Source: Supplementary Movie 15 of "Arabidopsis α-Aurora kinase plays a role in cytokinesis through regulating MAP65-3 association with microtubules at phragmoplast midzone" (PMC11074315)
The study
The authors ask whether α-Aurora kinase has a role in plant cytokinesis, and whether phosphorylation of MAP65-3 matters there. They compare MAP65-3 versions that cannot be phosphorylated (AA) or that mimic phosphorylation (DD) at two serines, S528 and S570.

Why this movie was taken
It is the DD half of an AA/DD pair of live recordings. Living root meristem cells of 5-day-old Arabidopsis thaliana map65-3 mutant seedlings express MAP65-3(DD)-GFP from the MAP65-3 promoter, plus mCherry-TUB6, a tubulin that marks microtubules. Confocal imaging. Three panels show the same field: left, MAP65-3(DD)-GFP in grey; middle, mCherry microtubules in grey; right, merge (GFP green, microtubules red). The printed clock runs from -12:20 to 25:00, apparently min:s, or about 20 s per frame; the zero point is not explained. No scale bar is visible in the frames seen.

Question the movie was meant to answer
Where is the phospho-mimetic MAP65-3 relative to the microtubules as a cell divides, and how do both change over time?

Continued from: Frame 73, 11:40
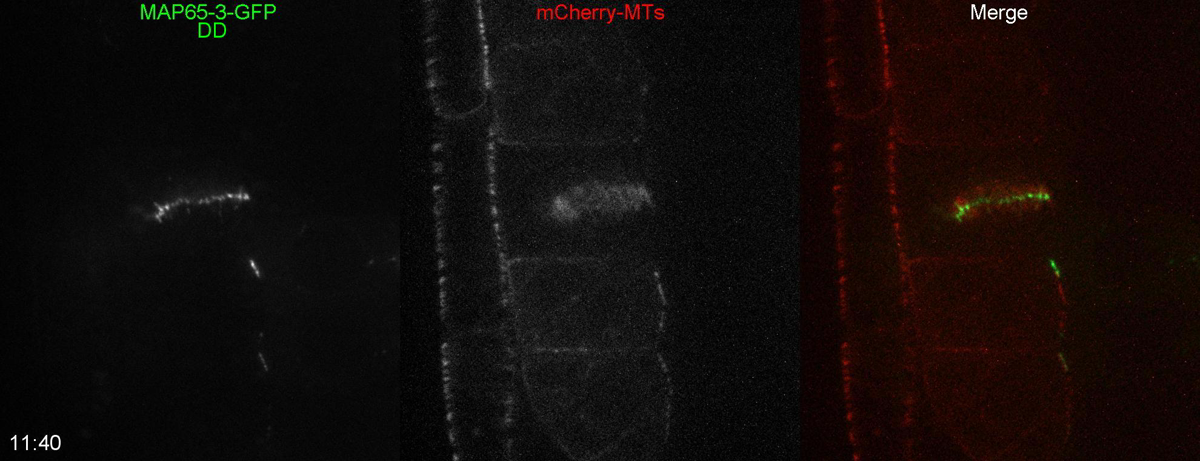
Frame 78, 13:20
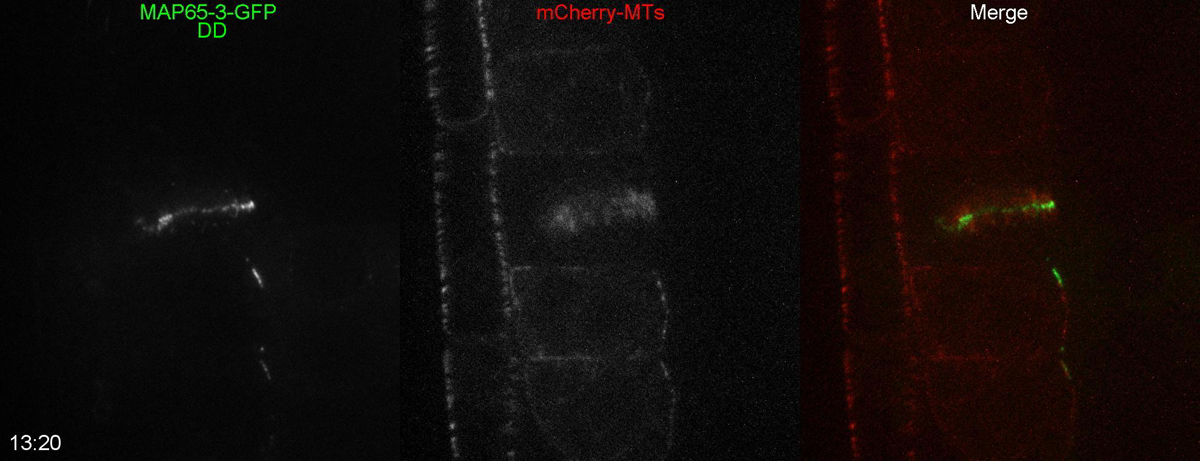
The phragmoplast now extends at its surface side, which had lagged behind the deep-side rim. Until about 12:40, DD protein concentrates at the bent surface-side tip; by 13:00 and 13:20, weaker spots and short bars reach beyond it toward the narrow file. The visible DD line lengthens by 10 to 20%, narrowing the gap to the shared wall, while the deep-side end stays in place relative to the cells below. Tubulin also spreads that way, so new overlaps are probably forming there. However, haze already lay in this region, so a tilted part of the disc coming into focus could account for some of the gain, and earlier notes may have underestimated surface-side growth.

Central turnover continues. Microtubules in the middle fall to about half of rim level, and DD protein there weakens at least as strongly while both ends stay bright. Cross-linker is therefore leaving along with its microtubules, but the line remains nearly continuous and the centre has not cleared.

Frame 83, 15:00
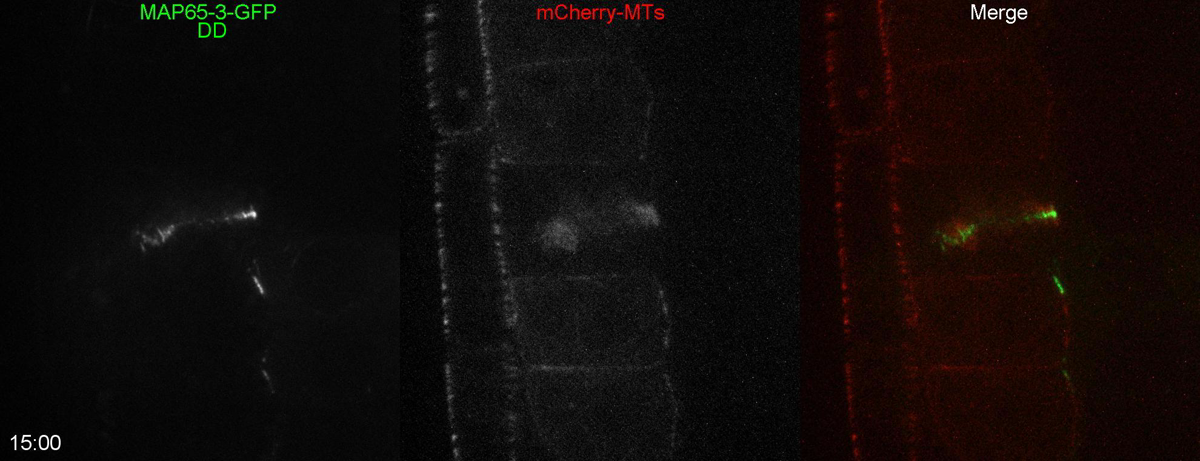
The phragmoplast enters its ring-like stage: microtubules are lost from the middle and persist mainly at the rim, which in this section appears as two separate tufts. The deep-side block thins from its central side and is a compact tuft by 15:00, while the surface-side tuft stays dense. Central tubulin is now down to about a third of rim level, and cortical microtubules nearby do not fade comparably, so this is central disassembly rather than bleaching, completing the thinning that began after about 10:00. Tubulin haze remains in between.

MAP65-3(DD) stays bright at both rims but weakens centrally to a thin, dotted line, about a tenth as strong as at the deep-side rim. It therefore leaves the centre at least as completely as tubulin; the dots stand out only because the background is dark, and probably mark overlaps on a few residual microtubules. The DD charge prevents neither clearing nor rim enrichment.

The array widens only modestly. At the surface-side rim, DD protein repeatedly gathers and splays, ending as several oblique bars, so overlaps there remain poorly aligned; the deep-side rim stays compact.

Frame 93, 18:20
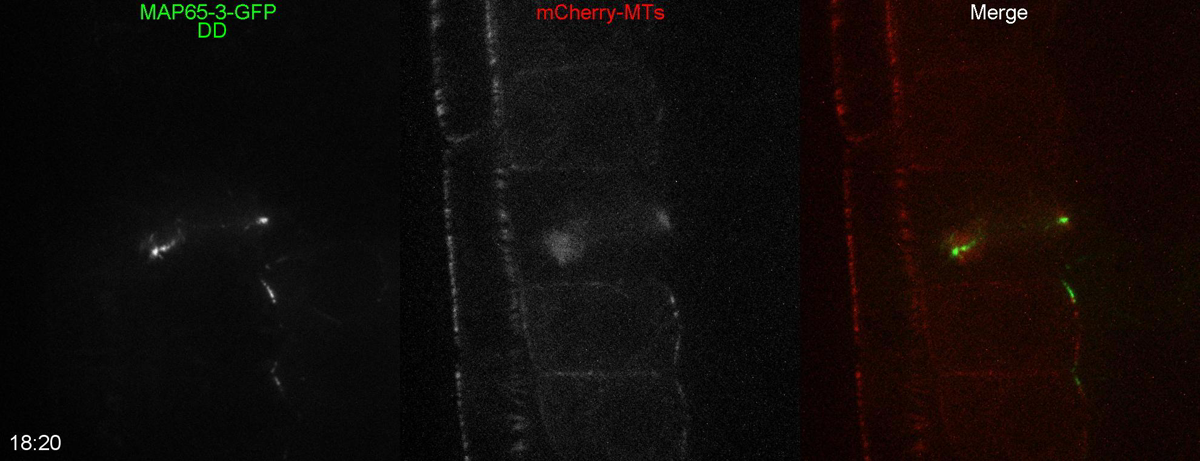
The phragmoplast finishes most of its central clearing and contracts at its deep-side rim, while its surface side remains active. MAP65-3(DD) shrinks at the deep-side end from a short bar with a tail to a single bright spot by about 16:40, and the tubulin tuft there becomes smaller. That rim no longer advances relative to the cells below, so it has probably reached the side wall and is being dismantled, though attachment is not shown.

Between the rims, DD protein fades from a dotted line to barely detectable traces, most of it gone by about 15:40, as the central tubulin also drops to its lowest levels so far. Cross-linker and microtubules thus leave together, with no sign that DD protein is retained on the cell plate. The bright stretches on the deep-side wall below do not fade, arguing against bleaching.

At the surface-side rim, microtubules stay dense and DD bars repeatedly gather and splay, ending concentrated toward the cells below. Yet the gap to the shared wall hardly narrows, so completion is lopsided. Persistent overlaps here suggest continued turnover with little net expansion in this plane.

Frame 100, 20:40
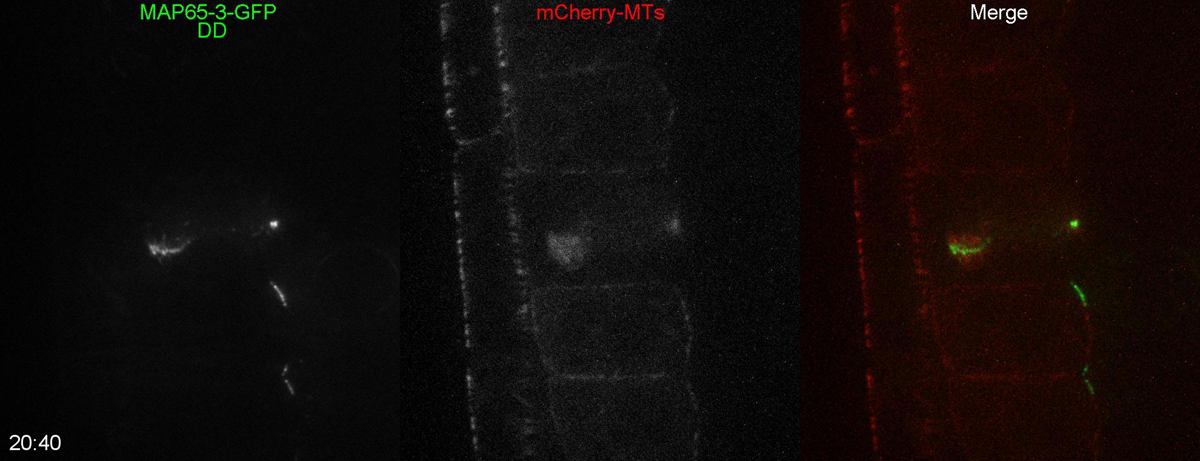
The phragmoplast's lagging surface-side rim advances again while its loose overlaps are drawn into register. Until about 19:00, MAP65-3(DD) at this rim sits in bright spots and splayed bars on a slope. By 19:40 these have joined into a shallow, curved line, which persists to 20:40 with short crossing bars only at the leading tip. Tubulin flanks the line on both sides, as expected of shortened overlaps at a midplane.

Over the same step, the distance from surface-side tip to deep-side rim grows by about 6%, and the tubulin tuft moves toward the shared wall with it, so this is not only a levelling of DD bars; the span then holds. The turnover without net expansion I suggested at 18:20 was therefore a pause. DD protein thus still permits late realignment and probably growth.

At the deep-side rim, DD protein remains a compact spot that weakens slowly while its tubulin tuft dims, as expected if overlaps are removed together with their microtubules. Completion toward the surface side remains unfinished.

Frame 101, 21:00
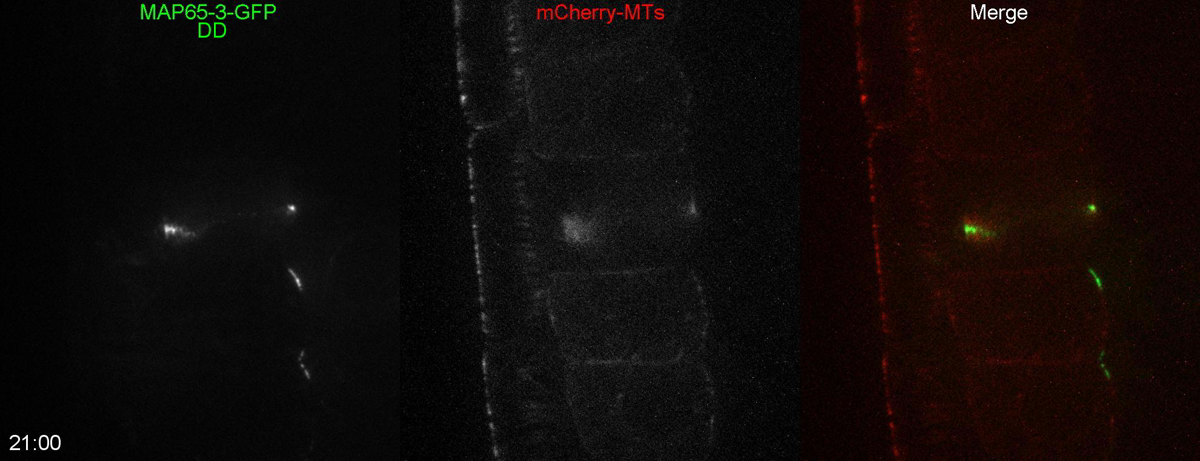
The surface-side part of the phragmoplast probably has not changed as much as it appears to. Over these 20 s the section shifts to a slightly different depth: the tissue moves together, and cortical microtubules along the wall shared with the narrow file go from sharp dots to faint stripes, as if that wall is now cut at another level. MAP65-3(DD) at the surface-side rim goes from a shallow curved line to a bright cluster of short bars at the leading tip, with a dim tail sloping the other way. This may be another part of the curved rim, so loss of the alignment seen by 20:40 is not established.

Both sections agree that DD protein is densest at the leading edge and weakens behind it, with tubulin on both sides, fitting active overlaps at the rim. The distance between rims is unchanged within error, so no growth is evident. The deep-side spot and its small tubulin tuft persist in line with the side wall, supporting arrival there.

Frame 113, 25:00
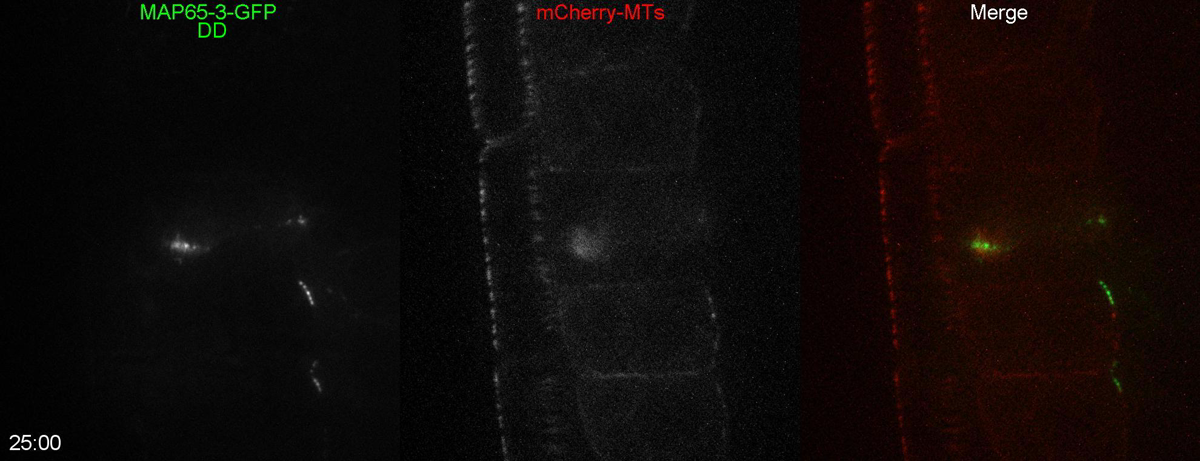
The two rims of the phragmoplast now clearly part ways: the deep-side rim is being dismantled while the surface-side one stays assembled. At the deep-side wall, the tubulin tuft dims steadily, is faint by 23:40 and nearly gone by 25:00. The compact MAP65-3(DD) spot dims over the same minutes, is still visible as a spot at about 24:20, then breaks into faint specks. Relative to their levels near 15:40, tubulin and DD protein fall almost in parallel, both to about a quarter by 25:00, so the cross-linker is released as its microtubules go. DD stretches on the wall below stay bright, arguing against bleaching, although some depth shift continues.

At the surface-side rim, DD protein goes from a cluster with a sloping tail to a flatter row of dots and short bars, within a dense tubulin tuft. Overlaps are probably still realigning, but the tuft and the rim-to-rim distance change by only a few per cent, so any advance toward the shared wall is slow.

The recording ends here with cytokinesis incomplete in this plane. The DD form has supported midline loading, compaction, expansion, central clearing and removal at a finished rim. Arriving at one side first is not in itself a defect: plates in other Arabidopsis root meristem cells also attach unevenly, with the phragmoplast persisting on the unattached side (PMC10355833).

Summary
Plant cells divide by building a cell plate inside a phragmoplast, two opposed microtubule sets that MAP65-3 is known to cross-link at the midline. Here a root meristem cell organises its spindle from -12:20 while MAP65-3(DD) stays mostly soluble, with a weak excess on spindle fibres. Around -05:40 to -04:00, as the spindle lengthens and anaphase probably begins, DD protein loads on mid-bundle segments at the equator. These line up by -02:20 and form one thin line by about -01:20, as polar fibres vanish and a compact phragmoplast forms. The array widens fastest up to about 02:00, then slowly, with DD protein reaching both rims; the rim facing deeper tissue leads (07:00) and the rim facing the surface-side file follows (about 13:20, 19:40). Meanwhile the midplane tilts, warps and relaxes. The centre thins from about 10:00 and has largely cleared of both tubulin and DD protein by about 15:40, leaving two rim tufts in section. The deep-side rim, probably at its wall, then loses both together and is nearly gone by 25:00. The surface-side rim is still assembled, so cytokinesis is unfinished in this plane.

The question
The movie answers the descriptive question clearly for one cell. DD protein is only weakly associated with the early spindle, then sits where opposed microtubules meet: equatorial segments (-04:00), a continuous midline (00:00), the full width including rims (07:00), then mainly the rims as the centre clears (15:00), and the surface-side rim plus deep-side specks (25:00). It follows microtubule gain and loss without visible delay. Fixed negative charge at S528 and S570 thus permits loading, compaction, expansion, clearing and release. The paper's companion movies give context, one cell each: wild-type MAP65-3 (Movie 9) goes through the same sequence, including central clearing and a lagging surface-side rim, whereas the AA form (Movie 14) stays along the midline after central microtubules have gone and labels the leading microtubule tuft poorly. DD therefore behaves like wild type here, and the pair suggests that phosphorylation at these sites helps MAP65-3 leave old overlaps and move to the rim. Rates and completion cannot be compared from single cells, and depth shifts limit late measurements.

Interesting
First, the persistent DD stretches on the deep-side wall are probably preprophase bands cut in section. They lie at matching levels on opposite walls of two deeper cells that contain DD haze around intact, round nuclei. This would mean that DD protein also binds the cortical ring that predicts the next division plane, as MAP65-3 does in other work (PMC6421500). Confidence is moderate, because tubulin in those cells is too weak to see. Test with volume imaging and a division-site marker, following those cells into mitosis.

Second, expansion is uneven and lopsided, while the midplane bends and recovers. The plate may be flexible until its rim meets a cortical guide. The asymmetry is clear in this plane but is not specific to DD: the wild-type movie shows it, and attachment is uneven in other root meristem cells (PMC10355833). Test with volume imaging and FM4-64, comparing genotypes.

Third, DD protein leaves with its microtubules, in the centre and at the deep-side rim, while in the AA movie about 40% of the early central signal remains at about 20 min, when central tubulin is almost gone. A permanently charged cross-linker may turn over freely, and an uncharged one may be trapped at the plate. Confidence is moderate with one cell each. Test with FRAP and matched fluorescence-decay curves in several cells of the wild-type, AA and DD lines.

